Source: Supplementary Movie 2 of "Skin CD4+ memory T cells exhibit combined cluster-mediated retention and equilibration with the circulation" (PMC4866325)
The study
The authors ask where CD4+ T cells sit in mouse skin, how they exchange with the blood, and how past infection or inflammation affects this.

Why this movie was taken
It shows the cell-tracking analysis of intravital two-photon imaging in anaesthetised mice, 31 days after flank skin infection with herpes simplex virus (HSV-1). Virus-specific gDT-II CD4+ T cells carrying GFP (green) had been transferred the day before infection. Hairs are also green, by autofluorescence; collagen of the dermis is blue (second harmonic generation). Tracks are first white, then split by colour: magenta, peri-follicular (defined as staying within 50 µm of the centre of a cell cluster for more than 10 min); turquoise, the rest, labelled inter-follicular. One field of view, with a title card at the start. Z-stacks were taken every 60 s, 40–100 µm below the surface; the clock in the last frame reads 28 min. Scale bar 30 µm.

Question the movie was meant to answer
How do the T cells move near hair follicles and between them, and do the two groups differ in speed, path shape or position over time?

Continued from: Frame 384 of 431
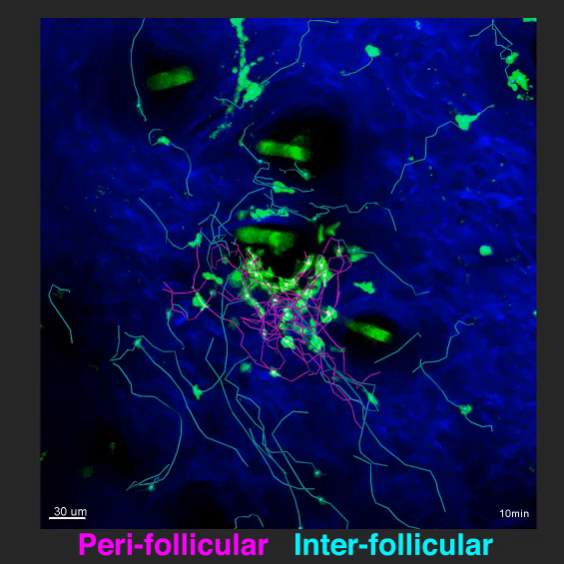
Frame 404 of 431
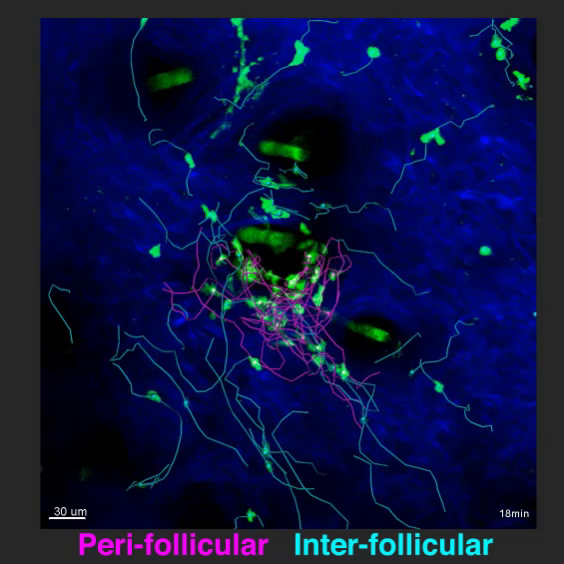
The gDT-II niche keeps leaking cells into the dermis while its core regroups. The band lining the gap at 10 min breaks into separate clumps by 17–18 min, and peri-follicular cells string out through collagen toward the lower corridor. The farthest lies about 75 µm from the tangle's centre, so the label records time spent near the cluster rather than present position.

Some exchange falls outside the two classes. At the rim away from the smaller hair, a broad GFP mass at 15 min resolves into two cells that part to about 55 µm, and the outward one belongs to neither group. Another unclassified cell skirts the smaller hair without settling. Both cells had paths in the earlier, unsorted overlay, so they were followed but left out of the sorting; the two groups therefore under-represent cells crossing the niche's edge.

Between the central hairs, cells approach the upper hair, then return toward the main one with little net displacement. These inter-follicular cells are locally confined too, perhaps by weaker follicular cues. The fixed round cell stays arrested.

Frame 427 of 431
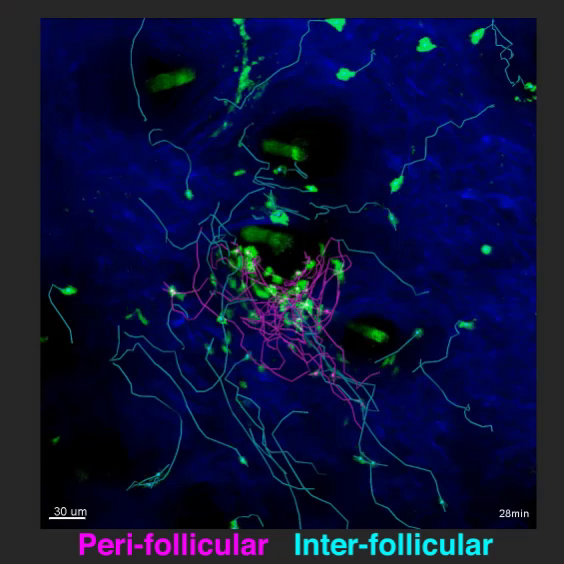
The gDT-II cells end the recording with their core still against the original follicle, although its arrangement keeps changing. By 22–23 min most border the collagen-free gap, by about 25 min a clump forms in the collagen beside it, and by 28 min the mass gathers at the gap's base while the corridor side thins. Regrouping, exit, movement in depth and the steady dimming of the field could all contribute, so individual exits do not show a net loss from the cluster.

The inter-follicular class still mixes behaviours. One cell leaves the space between the central hairs, travelling about 55–60 µm with a slow phase near 24–27 min, while others remain there, moving only about 2–3 µm/min. The unclassified dermal cell crawls about 55 µm past the cluster, so the two classes remain incomplete; the fixed round cell stays arrested.

The groups differ clearly in position and path folding, but little in speed: marked peri-follicular cells and moving cells in open dermis both step at a median of about 5–6 µm/min in projection, yet over 5 min the first are displaced by about 14 µm and the second by about 24 µm. Turning therefore confines the cluster's cells more than slowing does. Reversible local retention, probably through chemokine or antigen-presenting cells, fits best; neither signal was tested here.

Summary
A month after HSV-1 infection, gDT-II memory CD4+ cells patrol the skin while maintaining a dense cluster at one of four visible hair follicles. The same 28 min recording is replayed with different overlays. At 0 min, dozens of cells pack beside one hair, and others lie scattered in the dermis. The mass loosens over the first 10–12 min into a band along the follicle's gap and separate cells in nearby collagen, then those outer cells thin again. Cells keep regrouping, and at 28 min the core still borders the same hair. Collagen signal fades by over a third meanwhile, so late changes in cell number or size cannot be trusted.

Cells join and leave throughout. One cell inside the niche barely moves for 3 min, travels about 80 µm away by 11 min, then doubles back about 35 µm by 15 min. Another covers about 80 µm from the dermis to the cluster's edge by 22 min. Some peri-follicular cells move outward between 15 and 28 min. The cluster therefore probably persists through reversible local retention, perhaps by chemokine, adhesion or antigen-presenting cells, none of which was labelled.

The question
Largely. Position and path shape differ clearly: peri-follicular cells make folded, overlapping paths around one follicle, whereas many inter-follicular cells follow longer, more open ones (frames 287, 316, 355, 427). Net displacement is about 0.4 of path length for peri-follicular tracks and about 0.8 for inter-follicular cells in open dermis. The definition builds in some of this confinement, and inter-follicular cells between the central hairs are confined too (frame 404). Over time the core stays put while cells cross its boundary both ways (frames 195, 314, 355).

Speed differs little. Marked peri-follicular cells and moving cells in open dermis both step at a median of about 5–6 µm/min, while cells between the central hairs move at about 2–3 µm/min. These are estimates from projected track points; movement in depth is missed, crowded cells are under-tracked, and some cells crossing the niche's edge are left out of both groups (frames 169, 404). The companion movie shows similar clusters at only one or two of several hairs in three other fields, so the local pattern recurs, but the speed comparison rests on one field.

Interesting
1. Only one follicle holds a large cluster, mainly on one side and extending into collagen. A local cue, such as antigen-presenting cells or residual antigen, could explain it; in mouse genital HSV-2 infection, macrophage CCL5 holds CD4+ memory clusters (PMC7996247). The asymmetry is clear in this depth range; the cause is a guess. Image MHC II and chemokine reporters across many follicles, then deplete candidate cells or block MHC II.

2. Several cells use near-parallel routes below the cluster, in both directions, and at least one reverses along the way. Vessels or aligned matrix may guide them; in inflamed mouse skin, CD4+ effector cells need fibronectin, which lies along many collagen fibres, to crawl (PMC7393769). Shared routes are fairly certain, guidance is not. Label blood and lymphatic vessels, measure fibre orientation, and compare paths with randomised tracks.

3. One round cell stays fixed for 28 min while its neighbours crawl, and another rounded cell holds still for about 20 min before it elongates and moves off. Even a long arrest can thus be a pause; the fixed cell may be paused, arrested by antigen or dying. The immobility is well supported, its cause unknown. Combine a calcium reporter with a death dye and longer imaging.

